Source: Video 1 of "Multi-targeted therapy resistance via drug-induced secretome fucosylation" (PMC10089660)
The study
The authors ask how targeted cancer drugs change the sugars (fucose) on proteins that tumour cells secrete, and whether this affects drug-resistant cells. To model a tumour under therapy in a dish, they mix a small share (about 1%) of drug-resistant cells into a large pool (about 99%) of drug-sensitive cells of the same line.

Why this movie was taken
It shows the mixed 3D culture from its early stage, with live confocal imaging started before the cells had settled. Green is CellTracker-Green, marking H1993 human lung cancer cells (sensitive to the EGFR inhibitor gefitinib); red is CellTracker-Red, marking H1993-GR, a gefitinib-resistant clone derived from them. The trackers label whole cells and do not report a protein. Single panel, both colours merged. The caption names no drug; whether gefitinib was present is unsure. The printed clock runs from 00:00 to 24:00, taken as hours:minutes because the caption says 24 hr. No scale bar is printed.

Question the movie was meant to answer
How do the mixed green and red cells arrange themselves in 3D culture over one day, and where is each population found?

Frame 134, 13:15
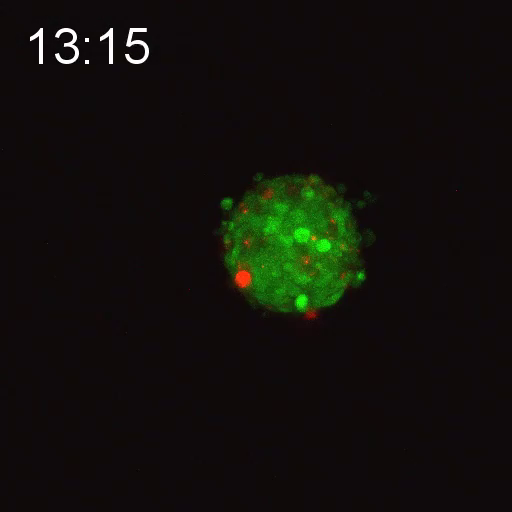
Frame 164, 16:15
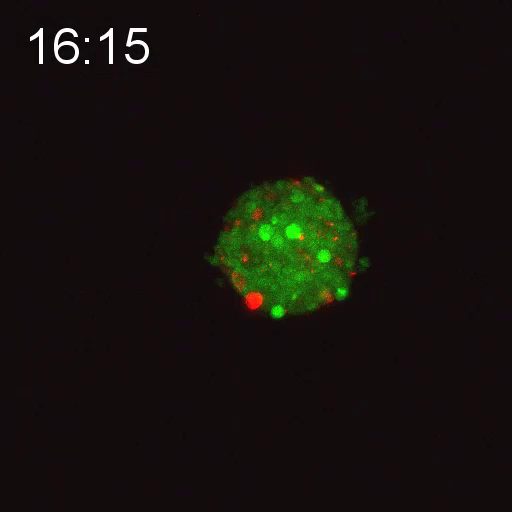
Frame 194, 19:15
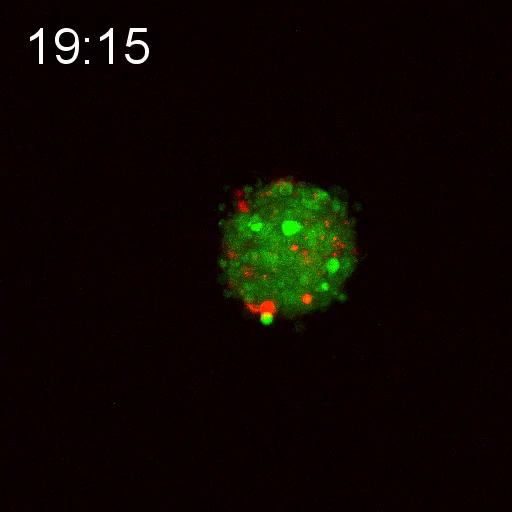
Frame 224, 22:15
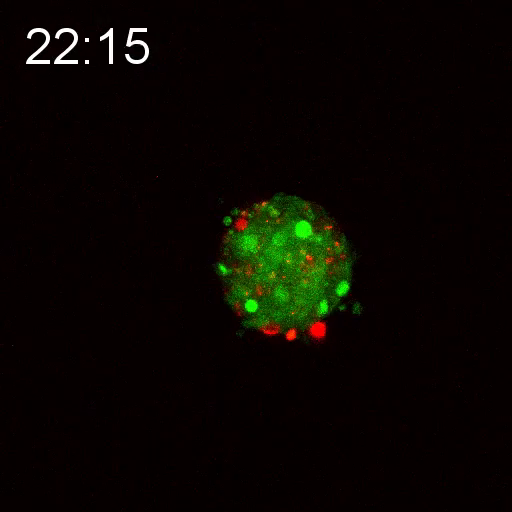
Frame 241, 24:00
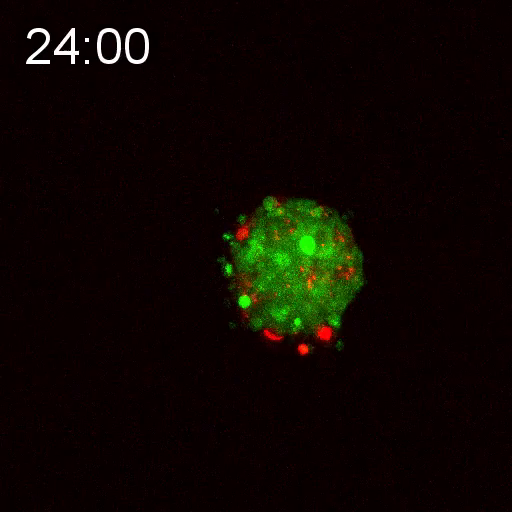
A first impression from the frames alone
Tracked cells of both types move outward at constant spheroid size. Seen: between about 16:15 and 21:00 a bright sensitive cell travels from beside the central bright cell almost straight to the left rim and narrows there. The right-hand bright sensitive cell moves from the interior toward the lower-right rim. An H1993-GR cell at the upper left goes from inside to the rim. The outline hardly changes. Inference: diverging in-plane motion at constant area needs cells to enter this plane from above or below, as in slow internal circulation or tilting. This matters because outward drift is then not special to resistant cells and weakens a sorting reading. At least two bright cells move inward near the lower rim, so the flow is not uniform.

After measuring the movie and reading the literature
A turning spheroid may mimic outward cell movement
In one ball of mixed lung-cancer cells that keeps its size, six of eight tracked bright cells, of both kinds, end further from the centre and two end nearer it, and part of this motion fits the ball turning over rather than cells flowing outwards.

What cannot be tested comes first: the movie has no depth information, the Methods text was not reachable, and there is one spheroid with eight trackable bright cells.

In the last eight hours the mixed spheroid has rounded up, yet its cells still change place. The first reader saw cells of both types drift outward while the outline stayed the same, and inferred entry from above or below.

The drift is there. The left sensitive cell goes from 0.43 to 1.07 of the radius, and narrows; the right one from 0.60 to 1.01; the upper-left resistant cell from 0.82 to 1.04. Six of eight cells end further out (3 of 5 sensitive, 3 of 3 resistant) and two further in. Radius varies by 2.4%.

Entry of cells into the plane is not required. At 19:00-19:30 a green and a red cell overlap sharply, as expected if several depths are collapsed into one picture. In such a view a turning ball carries near-side cells one way and far-side cells the other. A single rigid rotation fits the eight tracks to 4.2 px (frames 164-196) and 5.7 px (199-241), better than every scrambled set (5.2-6.5 and 6.7-9.3 px), and places the left and right cells at opposite depths in 6 of 6 leave-one-out fits in each window. It predicts held-out cells better than a fixed position for 7 of 8 and 6 of 8.

Several results count against a simple turn. Straight-line drift predicts held-out cells about as well: rotation wins only 5 of 8 and 4 of 8, and loses for the left cell in the later window. The turning angle changes with the cell left out (21-48 and 34-79 degrees). A simulated rigid ball would leave only 1.7 px, so cells also slide, deform or circulate. I put turning as the main cause at 55%.

Videos 2 and 3, settled and drug-treated, show almost no median radial motion, but many green tracks were lost and conditions differ.

For sorting, the two largest outward moves belong to sensitive cells, so outward motion in this spheroid is not confined to resistant cells. Three resistant tracks, all already near the rim, neither show nor exclude sorting. Resistant cells in the outer layer of mixed spheroids are known (PMC9135276). The figures opened from the source paper show stills and total intensity, no tracks. This is a real, largely ordinary effect and a caution for reading flattened movies; depth-resolved tracks would decide the rest.

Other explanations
1. Internal circulation with cells entering the plane (first reader): about 20% as main cause. For: residual non-rigid motion; straight drift of L; 6 of 8 cells end further out. Against: the overlap (1 pair) suggests a projection; 2 of 8 go in. No z data to test it.
2. Independent sliding or crawling of surface cells: about 15%. For: BigR, sR and SG change neighbours along the lower rim; residual 5.7 px; linear drift does as well as rotation for about half the cells. Against: tracks are coupled more than scrambled ones.
3. Sorting special to resistant cells: about 5% as the main cause of these tracks. Against: the two largest outward moves are green (L +0.64, Rt +0.41 R). For: all 3 of 3 red cells end further out, against 3 of 5 green; three cells starting at 0.82-0.94 R cannot settle it.
4. Stage drift, focus or rescaling alone: about 5%. Drift was removed by centring; scaling cannot move cells; focus is not testable.
The reader's refuter 'rigid tilt' is partly met: a rigid part is supported but leaves much unexplained.

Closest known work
Nearest opened: PMC9135276: CellTracker-labelled gemcitabine-resistant and parental pancreatic cells in mixed spheroids; resistant cells prefer the outer layer, many being excluded as the cell network contracts. Same: labelled resistant/sensitive mix, rim position. Differs: it reports sorting by cell type; here 3 of 5 sensitive cells also end further out in one spheroid. What is left as new: tracks showing that movement of the whole spheroid may mimic outward drift in this kind of movie.
PMC7455028 (opened): model of inward advection of beads and labelled cells in spheroids. Same: flow at near-steady size. Differs: inward, driven by growth.
PMC12859480 (opened): displacement and well rotation confound time-course imaging of spheroids. Same: sample motion as confound. Differs: positions of whole spheroids, not 3D turning of one.
PMC9943890 (not opened): collective rotation in flat epithelial colonies.
Searches gave no closer title; only titles and openings were screened.

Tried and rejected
Automatic nearest-peak tracking swapped identities of several cells. First anchoring was 12 px off in the top sheet rows; corrected in a check. The percentile outline of a check fixes its own area, so size was re-measured. An unbounded six-cell rigid fit gave depths of hundreds of px; depth was then bounded. Rotation against linear drift on held-out cells gave no clear win. The scrambled-partner control was run only for frames 164-196. The same motion was not found in Videos 2 and 3.

